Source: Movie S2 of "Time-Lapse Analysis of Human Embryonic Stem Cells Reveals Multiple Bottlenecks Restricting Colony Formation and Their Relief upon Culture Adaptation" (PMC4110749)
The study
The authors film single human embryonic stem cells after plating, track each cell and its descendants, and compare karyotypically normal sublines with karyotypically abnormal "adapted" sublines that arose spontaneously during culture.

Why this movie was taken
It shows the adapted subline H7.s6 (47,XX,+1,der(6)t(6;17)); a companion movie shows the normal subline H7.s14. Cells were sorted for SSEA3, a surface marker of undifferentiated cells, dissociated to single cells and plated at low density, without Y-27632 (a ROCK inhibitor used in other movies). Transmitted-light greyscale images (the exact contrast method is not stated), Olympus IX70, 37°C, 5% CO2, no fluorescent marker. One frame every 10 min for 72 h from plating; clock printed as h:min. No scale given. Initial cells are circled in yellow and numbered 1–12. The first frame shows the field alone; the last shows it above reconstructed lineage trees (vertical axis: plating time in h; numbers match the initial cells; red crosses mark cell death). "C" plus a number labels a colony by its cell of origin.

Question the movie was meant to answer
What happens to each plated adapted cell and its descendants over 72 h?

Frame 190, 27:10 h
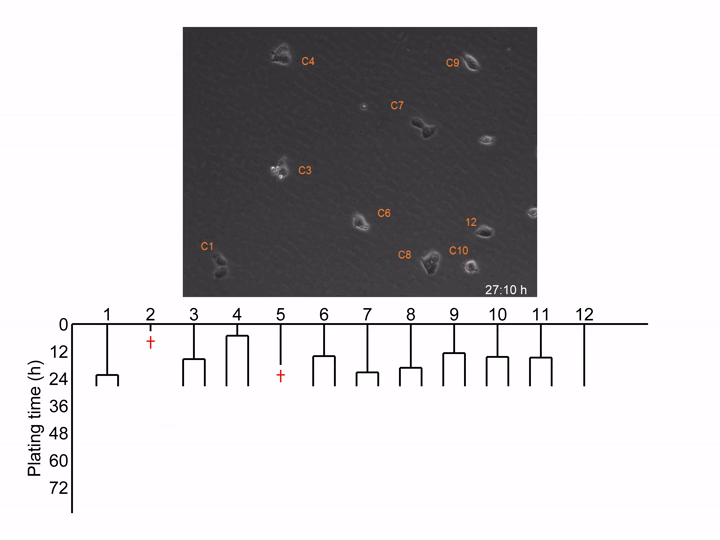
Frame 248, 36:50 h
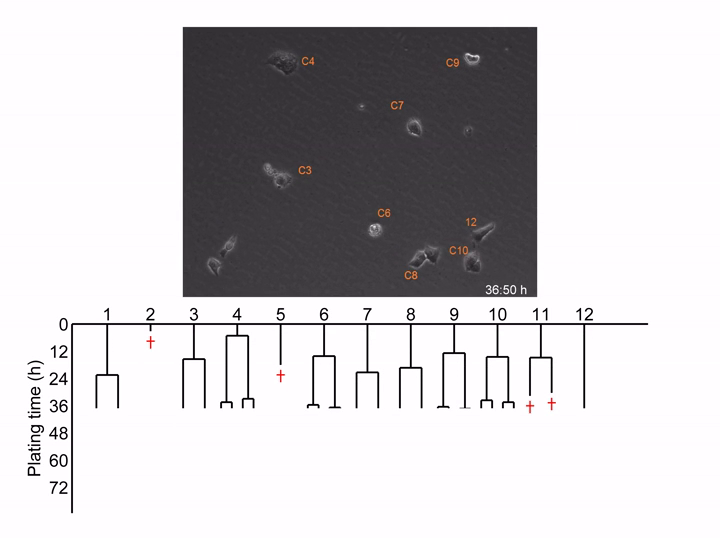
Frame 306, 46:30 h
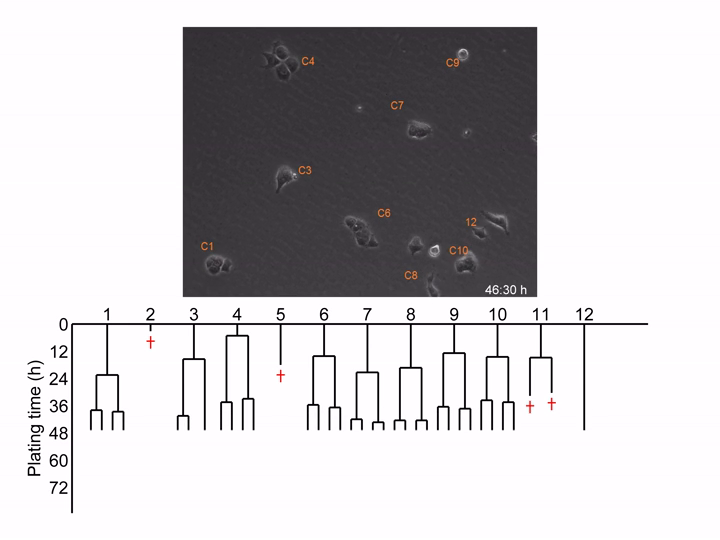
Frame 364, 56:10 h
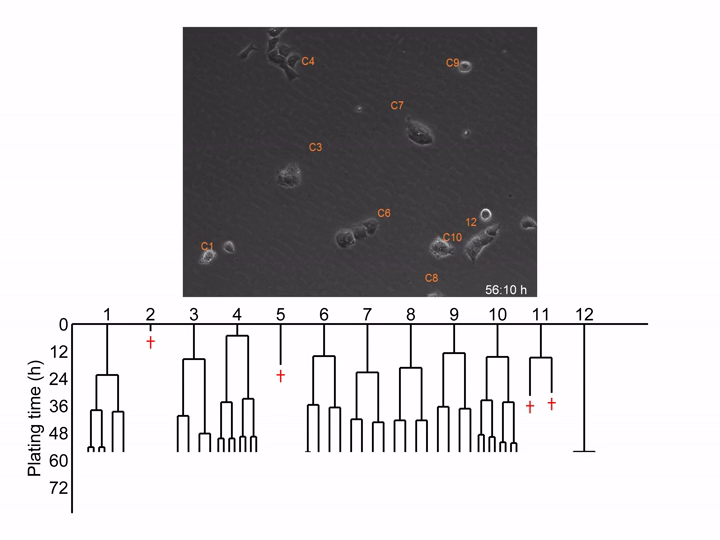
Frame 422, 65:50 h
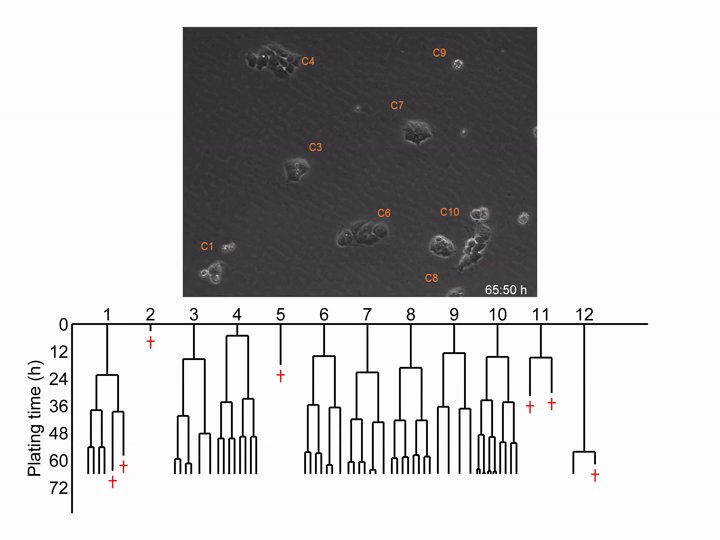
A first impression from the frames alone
Whole sister pairs contract into one body around division, and C9 alone never respreads. Seen: several spread pairs draw in to a compact, bright body and not just one rounded mitotic cell. C9 does so by 30:30 h, C4 at 34:50 h, C6 from about 34:50 to 39:10 h, C1 at 39:10 h and C7 at 41:20 h. The whole C7 group does it again at 61:00 h. C4, C6, C1 and C7 flatten within hours, but C9 does not. For C6 and C9 the compact state lasts hours, much longer than a normal mitosis of about an hour (established knowledge). Inference: in two- to four-cell colonies, mitotic cortical tension may spread through E-cadherin junctions and pull non-mitotic sisters off the matrix. Each division would then be a repeated detachment test that C9 fails. The notes treat these as separate roundings.

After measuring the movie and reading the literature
Sister cells ball up together at division
Three of five measured pairs of sister stem cells shrank to a compact bright body when both sisters divided close together, while the one pair that never flattened again (C9) had already balled up hours before its divisions were scored.

What cannot be tested comes first: these movies carry no nuclear, junction or force marker, so which cells are in mitosis, and what pulls on them, is unknown.

The first reader saw sister pairs draw into one bright body around their second division and flatten again, except C9. Compared with each colony's own quiet periods, three of five measurable pairs contract beyond anything seen away from division: C1 (about -70%, inflated by a label), C4 (-54%) and C6 (-28%). The C7 pair and C9 do not. The four-cell C7 group does at 60.8 h (-30%), but two similar episodes, in C1 and C6, do not. In all, 5 of 17 division episodes exceed background, and the average fall is larger than for shifted times. The contraction is real but inconsistent.

Sisters divide within 1.5 h of each other in seven of eight colonies, so a pair often shrinks because both members round up. The normal pair C11 does so clearly, -50%, with sister divisions about 10 min apart, and an adapted pair in Y-27632 does so by 31%. Synchrony is not enough, however: C4 falls only 11% when all four cells divide, and a relation between fall and fraction dividing holds only if C9 is left out. The idea that one mitotic cell pulls in resting neighbours has little support: five of six single divisions in larger groups show nothing beyond background, while C6 at 68.8 h (-19%) and the drawn-in partner in C1 keep it possible.

C9 is a separate matter. Its sisters overlap from 22:20 h and form a smooth ball by 31 h, yet divisions are scored only at 36.4 and 37.2 h, with no change in footprint. Those divisions did not detach it. C10, not listed by the reader, is rounded from about 15 to 31 h and then divides and spreads. So long rounding is not always fatal, from one pair each way. C9's cause is unknown; stacking, a failing cell or a cell-in-cell state all fit the images.

The source paper draws these divisions and deaths and already suggests that detachment at division may kill cells; its figures for this movie show no colony contraction. The nearest opened work, PMC10104879, shows that mitotic cells loosen from matrix and hold neighbours more tightly, which makes clumping expected.

Conclusion: observation partly confirmed, proposed mechanism not supported, mostly ordinary. A nuclear reporter and spread area over whole cell cycles in many pairs would decide it.

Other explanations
A. First reader: mitotic tension pulls non-mitotic sisters off through E-cadherin. For: C1 at 37:40-38:00, partner drawn in before it rounds; C6 at 68.8 h, 1 of 6 single divisions in larger groups; C3 at 40.3 h, though one of two cells rounding would also give about -25%. Against: 5 of 6 single divisions show nothing beyond background; in mmc5 C4 the sister is still spread beside a rounded cell. Persistence with Y-27632 (1 measured pair) argues only against a need for full ROCK activity. About 20% that some pulling occurs; below 5% that it explains C9.
B. C9 is a cell-in-cell pair. For: overlap from 22:20, ring no bigger than one mitotic cell (121 vs 109-112 px), double rings at 40:40-43:00. Against: stacking, blebs or halo optics look alike, and two divisions were scored. About 10%.
C. C9's scored divisions are shape changes of a failing cell: outlines at 36:50-37:30 are bilobed, then one ring of the same size. About 25%; it would leave the early rounding unchanged and would remove C9 from the synchronous pairs.
D. Drift or display artefact: rejected; single blurred frames such as 36:40 exist.

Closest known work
Nearest opened: PMC10104879 (passages): mitotic cells weaken matrix adhesion and strengthen adhesion to neighbours, in HeLa and MDCK. Same logic for sisters clumping; not hESC, no colony footprint.
PMC4110749 (source, opened): same cells, detachment-at-division idea, no footprint.
PMC5505699 (passages): mitosis-driven entosis in Cdc42-depleted 16HBE; C9 differs by rounding before its scored mitoses, with no resolvable inner cell.
PMC5428844 (passages): movement of hESC pairs; no contraction at division in the passages read.
Abstracts only: PMC2500174, PMC4696517, PMC5511046.
Left as new: only the description of small hESC colonies contracting at some divisions, and C9/C10 rounding long before division.

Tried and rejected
My first draft said contraction scales with the fraction of cells dividing. The added test did not support this with all 17 episodes (p=0.11; 0.02 only without C9), and C4 with four of four (-11%), C6 (-12%) and C1 (-15%) with two of four go against it; withdrawn. It also counted the C7 pair as contracting; with its own null it does not. 'Clumps for over an hour' for mmc5 C4 was also too strong: only 0.33 h below 75%.
First segmentation failed and was redone. The tight ring measure is used only for round bodies. C8, C10, mmc4 and mmc5 C2/C10 traces merge or follow the wrong object and are not counted. Tree times for mmc5 could not be read automatically. No physical units: field scale was not checked. The searches for colony contraction at mitosis found none, a limited search.

